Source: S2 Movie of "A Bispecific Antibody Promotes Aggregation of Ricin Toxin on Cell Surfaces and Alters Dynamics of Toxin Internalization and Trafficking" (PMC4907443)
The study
Ricin is a plant toxin whose B subunit (RTB) binds galactose-containing receptors on cells. Once taken up, ricin can travel backwards to the trans-Golgi network (TGN) and the endoplasmic reticulum. The authors test whether engineered camelid antibodies change how ricin is taken up and where it goes in cultured human cells.

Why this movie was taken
It is one of three live recordings with a TGN marker: ricin alone, ricin with JNA6 (this one) and ricin with JJX12. JNA6 is two copies of one RTB-binding antibody domain joined together; JJX12 joins an RTB-binding and an RTA-binding domain. Cells are A549 human lung epithelial cells. Green is ricin-FITC, pre-mixed with JNA6; red is an RFP-tagged Golgi enzyme marking the TGN, expressed transiently. Cells were given the mix for 20 min at 37°C, washed, then filmed (60x objective). Single two-colour view; 30 frames, total length stated as 120 min (the methods describe 60 min of imaging). No printed clock or scale bar.

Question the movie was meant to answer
Where is ricin over time when JNA6 is present, and does it overlap with the TGN?

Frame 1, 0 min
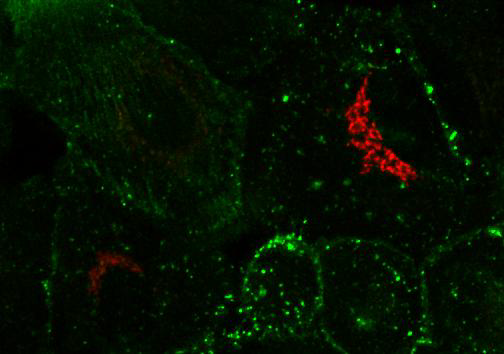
These A549 lung epithelial cells are at the start of ricin's inward route. RTB normally holds the toxin to galactose-bearing glycoproteins and glycolipids at the plasma membrane. From other work, endocytosis delivers it to early endosomes, most is then recycled or sent to lysosomes, and only about 5% reaches the TGN and then the ER, from where RTA enters the cytosol and inactivates ribosomes [PMC6628406]. JNA6, with two RTB-binding domains, could hinder receptor binding, cross-link toxin or redirect its sorting; the movie tests whether ricin still reaches the TGN.

After the 20 min pulse, ricin-FITC still lines many cell borders, in places as bright clusters, so JNA6 has not abolished attachment. Discrete puncta inside the outlines, densest in one rounded cell, are probably endosomes, though a single optical plane cannot exclude patches on the upper or lower surface. Uptake varies between cells.

The Golgi enzyme marks an intact, compact ribbon beside the probable nucleus in one strongly expressing cell, a fainter arc in another, and a very weak ring around the nucleus of the large flat cell. The bright ribbon holds no more ricin than the cytoplasm around it; the nearest puncta lie beside it, one touching its tip. The fainter ribbon carries weak, grainy ricin signal slightly above its surroundings, which could be early arrival or endosomes lying over it. Unmarked cells cannot be scored for TGN overlap, and because FITC dims in acid, ricin in acidic compartments may be under-reported.

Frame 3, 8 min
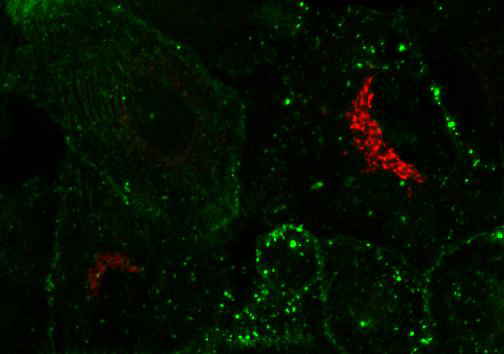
Ricin is still mostly at the surface and in probable endosomes 8 min into filming, with no bulk delivery to the TGN. Cell borders remain labelled, so with JNA6 present a surface pool persists, whether because internalisation is slow or because recycling replenishes it. In the rounded cell the outline narrows and shifts outward at its top, leaving a large ricin punctum clearly inside the rim where it had sat within the border cluster. This could be endocytosis, but the membrane's own movement or a small focus change would look similar.

The bright Golgi ribbon stays compact and free of obvious ricin. The punctum at its tip holds its place without merging, so contact alone does not show delivery. A small marker-positive element separates beyond that tip, probably a tubule or vesicle, or ribbon leaving the focal plane. In the fainter ribbon, a speck of ricin signal appears by 4 min and is still present at 8 min: possible early TGN entry, or an endosome lying over it.

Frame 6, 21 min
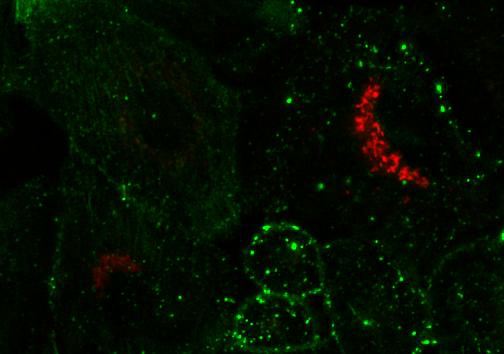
The rounded cell of the earlier notes now sits against a second rounded cell of similar size. By 12 min a curved outline and a ricin-lined boundary between two lobes replace the earlier carpet of puncta, and the boundary persists through 21 min. Late cytokinesis is a reasonable guess, but without a DNA or spindle marker, a neighbour rounding up or coming into focus fits too. The earlier outline shift may therefore reflect this shape change rather than endocytosis. The large punctum stays inside the upper cell throughout, supporting an internal compartment, and ricin persists on both surfaces.

Along the border of the cell with the bright ribbon, two large ricin clusters draw together to under half their starting separation, so surface or near-surface ricin is mobile along the edge.

The bright Golgi ribbon gains no obvious ricin, and the punctum at its tip still does not merge. The detached marker element becomes rounder, more like a vesicle or Golgi fragment. The speck over the fainter ribbon is no longer distinct, weakening the case for TGN accumulation. Continuous labelling on the borders of larger cells weakens, on one to about a third of its starting level, while large, still puncta nearby keep their brightness and sharpness. Net internalisation or release from the membrane therefore fits better than bleaching or lost focus.

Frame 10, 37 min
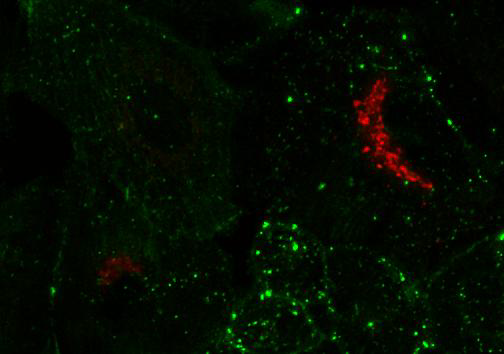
Ricin's continuous surface label is giving way to a more punctate pattern. The upper rounded cell keeps a clear rim until 25 min; by 37 min the rim is faint and broken, yet its large punctum and other puncta stay bright. Borders of the flatter cells and the haze over the large flat cell also dim. Large puncta that hardly move in several cells stay equally bright and sharp, so neither bleaching nor focal drift accounts for most of this. Net internalisation or dissociation fits best, although the rounded cell's changing profile could also thin its rim.

Along the border of the cell with the bright ribbon, the two large ricin clusters that had converged move apart again, back to nearly their starting spacing, and the upper one shrinks. Membrane remodelling or endosome movement beneath the edge would both give this back-and-forth motion.

The Golgi ribbon narrows and lengthens slightly without gaining obvious ricin along it, and the fainter ribbon draws in from an arc toward a compact cap. The punctum stays at the bright ribbon's edge, and a slight overlap at the extreme tip appears only at 37 min, too little to establish entry. Puncta lined up near the fainter ribbon remain outside it, so bulk TGN delivery is still not visible.

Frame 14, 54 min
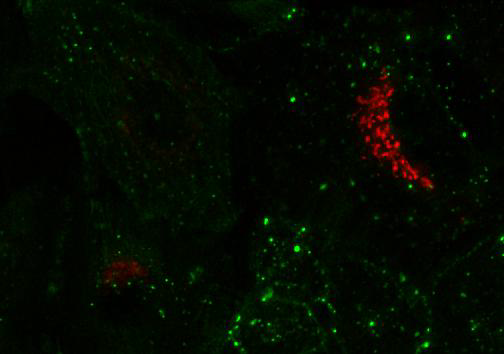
Ricin remains mostly in puncta separate from the TGN. Borders fade further; the left cell's edge and its punctum fade and blur and small puncta drop out, so focal drift probably begins to contribute alongside internalisation. The upper rounded cell's large punctum stays bright and nearly fixed, as a stable endosome or lysosome would; without an endosomal marker, its identity is a guess.

The two border clusters behave differently. The lower creeps along the edge. The upper also slides along it until 46 min, but by 50 min a punctum of the same brightness lies beyond the border, on the side away from the nucleus and Golgi, and it is farther out by 54 min. If it is the same object, it did not move inward to the TGN; transfer to, or transport in, the neighbouring cell is possible, although frames 4 min apart cannot prove identity.

The large flat cell's free margin has drawn back steadily since the start, widening the cell-free gap beside it; nothing here reports the cause.

The bright Golgi ribbon breaks up visually into short tubules and grains while keeping its overall crescent. This could be remodelling or a different optical slice. Faint ricin specks now recur at its lower tip, strengthening the case for close contact there, and small puncta line the fainter ribbon's lower edge by 54 min. Neither ribbon fills with ricin, so any TGN entry remains minor or below detection.

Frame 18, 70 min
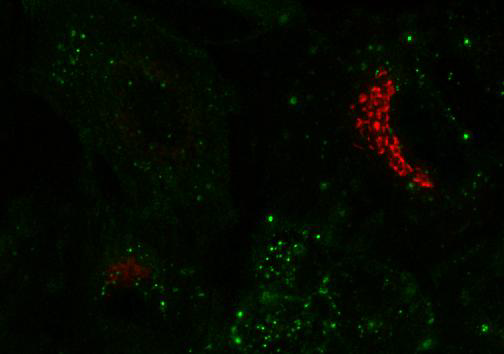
Ricin is now seen mainly in small puncta inside the cells, still largely outside the TGN. In both rounded cells, fine interior puncta stand out from 62 min as the outlines weaken, and the beaded boundary between the cells fades by 70 min. Their number does not clearly rise, so this is not evidence of fresh endocytosis; the optical slice is moving through the cells.

The upper cell's large punctum, which I called stable, dims and spreads at 62 min, looks partly hollow at 66 min and is hard to find by 70 min. Other large, motionless puncta in the neighbouring cells, and the one at the bright ribbon's tip, dim and spread over the same minutes, while those along the far border of the bright-ribbon cell stay sharp. Separate compartments would not fission, swell or acidify together, so most of this dimming is loss of focus rather than a change in the compartments.

The bright Golgi ribbon resolves into loops and short tubules within the same crescent, arguing against wholesale dispersal. Ricin specks touch its nucleus-facing edge at 70 min, and the tip punctum dims without filling the ribbon. A few specks flank or overlie the fainter ribbon, and one punctum sits against its lower margin, making minor entry possible but unproven.

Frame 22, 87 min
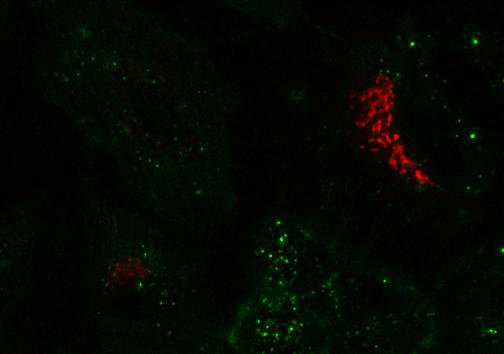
Ricin continues to occupy discrete compartments, probably endosomes or lysosomes, without visibly accumulating in the TGN. In the two formerly rounded cells, fine puncta stay bright while the bright edge clusters on the lower cell blur and disappear by 83 to 87 min. By 87 min many puncta form a compact group in the lower cell. Inward, dynein-driven endosome movement could gather them, but cell spreading or a changed focal plane could too. The boundary between these cells is now hard to trace, so the movie cannot settle whether they are recent daughters.

The bright Golgi ribbon changes from loops to short rods, and its waist thins and partly separates by 87 min. The crescent persists, so this is local remodelling or a new slice through the cisternae, not dispersal. Its tip punctum shrinks by 79 min, then fades to haze. Large, still puncta elsewhere in the same and neighbouring cells fade to haze with it, whereas those at the far border stay sharp, so the tip punctum has most likely left the focal plane; its fading says nothing for or against delivery there. At the fainter ribbon, a bright punctum keeps contact with the lower margin from 70 to 87 min. Contact this long suggests an endosome held close to the Golgi, but it is not proof of entry.

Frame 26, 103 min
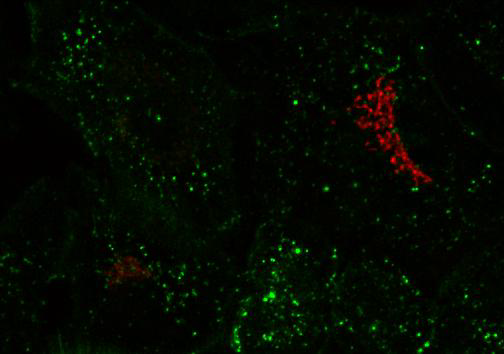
Ricin remains in many separate compartments spread through the cells rather than collecting in the TGN. Little changes until 95 min; then, by 99 min, puncta appear in nearly every cell at once, and the bright edge clusters of the lower cell return. Ricin was washed away long ago, and trafficking would not be synchronised between cells, so this is almost certainly a refocus. The upper cell's large punctum, the one at the bright ribbon's tip and other large, motionless puncta that blurred from about 62 min reappear in their old places, so those compartments had persisted unseen.

This gives a fairer view of the surface. In a plane where those puncta regain most of their brightness, cell borders return only as faint lines, far weaker than in the first 20 min. Continuous surface ricin has therefore really declined, through internalisation or release, while the large flat cell shows more distinct puncta than at the start.

The bright Golgi ribbon keeps its crescent, and its partly separated waist is continuous again, so that gap was transient or optical. Puncta crowd its upper end, one speck touches its nucleus-facing edge, and a pair sits just beyond its lower tip. Puncta flank the fainter ribbon, and grainy ricin signal now overlies part of it. Neither fills with ricin, so minor TGN entry remains unresolved.

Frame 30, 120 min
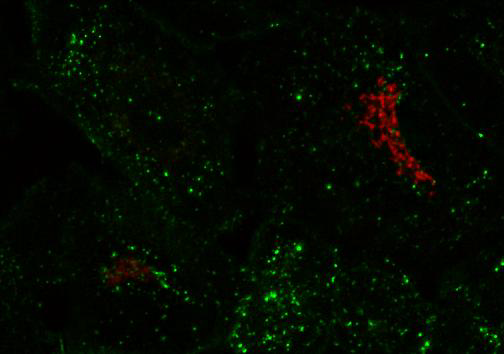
At two hours, ricin is still spread among many compartments with no bulk transfer to the TGN, but the case for limited contact or entry is stronger. At the bright Golgi ribbon's waist, a ricin speck recurs at the nucleus-facing edge from 103 to 120 min, overlaps the enzyme signal at 112 and 116 min, then sits nearer the edge. An endosome docking there, or a little ricin entering the TGN, would both fit; overlap in one plane cannot separate them. Overlap at the lower tip appears at 112 and 120 min, and a small marker-positive element lies beyond it by 120 min, probably a vesicle or a tubule cut by the focal plane.

The fainter ribbon shows the broadest overlap of the movie: at 112 min several ricin grains lie across it, and fewer remain by 120 min. Puncta also crowd the cytoplasm around it, so some grains may be endosomes above or below the Golgi. By 120 min puncta trail from one end, as endosomes strung along microtubules would, though no track is labelled. Two large puncta near the bright ribbon barely move.

Ricin therefore still reaches the Golgi region with JNA6 present; this movie alone cannot say whether less of it enters the TGN than without the antibody.

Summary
Ricin's RTB subunit binds galactose-bearing receptors on A549 cells. From other work, endocytosis then delivers the toxin to endosomes, from which most is recycled or degraded and about 5% reaches the TGN [PMC6628406]. With JNA6 present, ricin starts on cell borders and in puncta (0 min). It still rims two adjoining rounded cells at 21 min, but continuous border label is already falling by 21 to 37 min, while large, still puncta keep their brightness and focus. Focus then slips from about 62 min, blurring many compartments, and is restored near 99 min. In the restored plane those puncta return in place but the borders stay faint, so surface ricin really declined, by internalisation or release. The large flat cell has exchanged much of its haze for puncta by 120 min.

Some puncta hold their place, while others move or gather, as endosomes and lysosomes would. In the companion JNA6 recording with a late-endosome marker, ricin puncta overlap that marker increasingly, which supports this identity. The bright Golgi ribbon changes between grains, rods and loops (54 to 87 min) but keeps its crescent beside the probable nucleus. Times assume the stated 120 min length.

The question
The movie answers partly. With JNA6, ricin occupies the surface and puncta early (0 to 21 min), then mainly dispersed puncta (54 to 120 min). The bright ribbon never fills: ricin over it stays close to that of nearby cytoplasm, with small overlaps at its waist (112 and 116 min) and tip (112 and 120 min). The fainter ribbon carries weak grainy overlap at 0 to 8 min and again at 103 to 120 min, greatest at 112 min, amid crowded puncta. Entry, docking and optical superposition remain indistinguishable.

In the companion ricin-alone movie, ricin gathers tightly beside the nucleus and overlaps the marker in all four clearly marked cells by mid-movie, several-fold above their outer cytoplasm. JNA6 therefore seems to leave ricin more dispersed and less TGN-associated. That is a comparison of single fields, with two scorable marked cells here, one focal plane, a marker far brighter than ricin and FITC's acid dimming, so it is suggestive only.

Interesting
1. A few large ricin compartments barely move for two hours, inside the upper rounded cell and near the bright ribbon. They blur together by 87 min and return in place by 103 min, so they left focus and did not change. They could be late endosomes, lysosomes or toxin–antibody aggregates, some perhaps still outside the cell. Persistence is fairly certain, identity is not. LysoTracker plus surface quenching of FITC with trypan blue would separate these.

2. Two rounded cells share a ricin-lined boundary from 12 min that is hard to trace by 87 min and does not return after refocusing. They may be daughters respreading after division, with ricin inherited by both; in the ricin-alone movie a rounded cell becomes just such a ricin-lined pair. Confidence is moderate at best, because no mitosis was seen here. Filming from before the pulse with a DNA marker would test it.

3. A ricin punctum keeps contact with the fainter ribbon's lower margin from 70 to 87 min, and many more surround that ribbon by 120 min. Dynein could carry endosomes toward the Golgi region. Confidence is moderate for proximity, low for transport. Three-dimensional tracking with dynein inhibition or nocodazole, plus Rab markers, would test it.

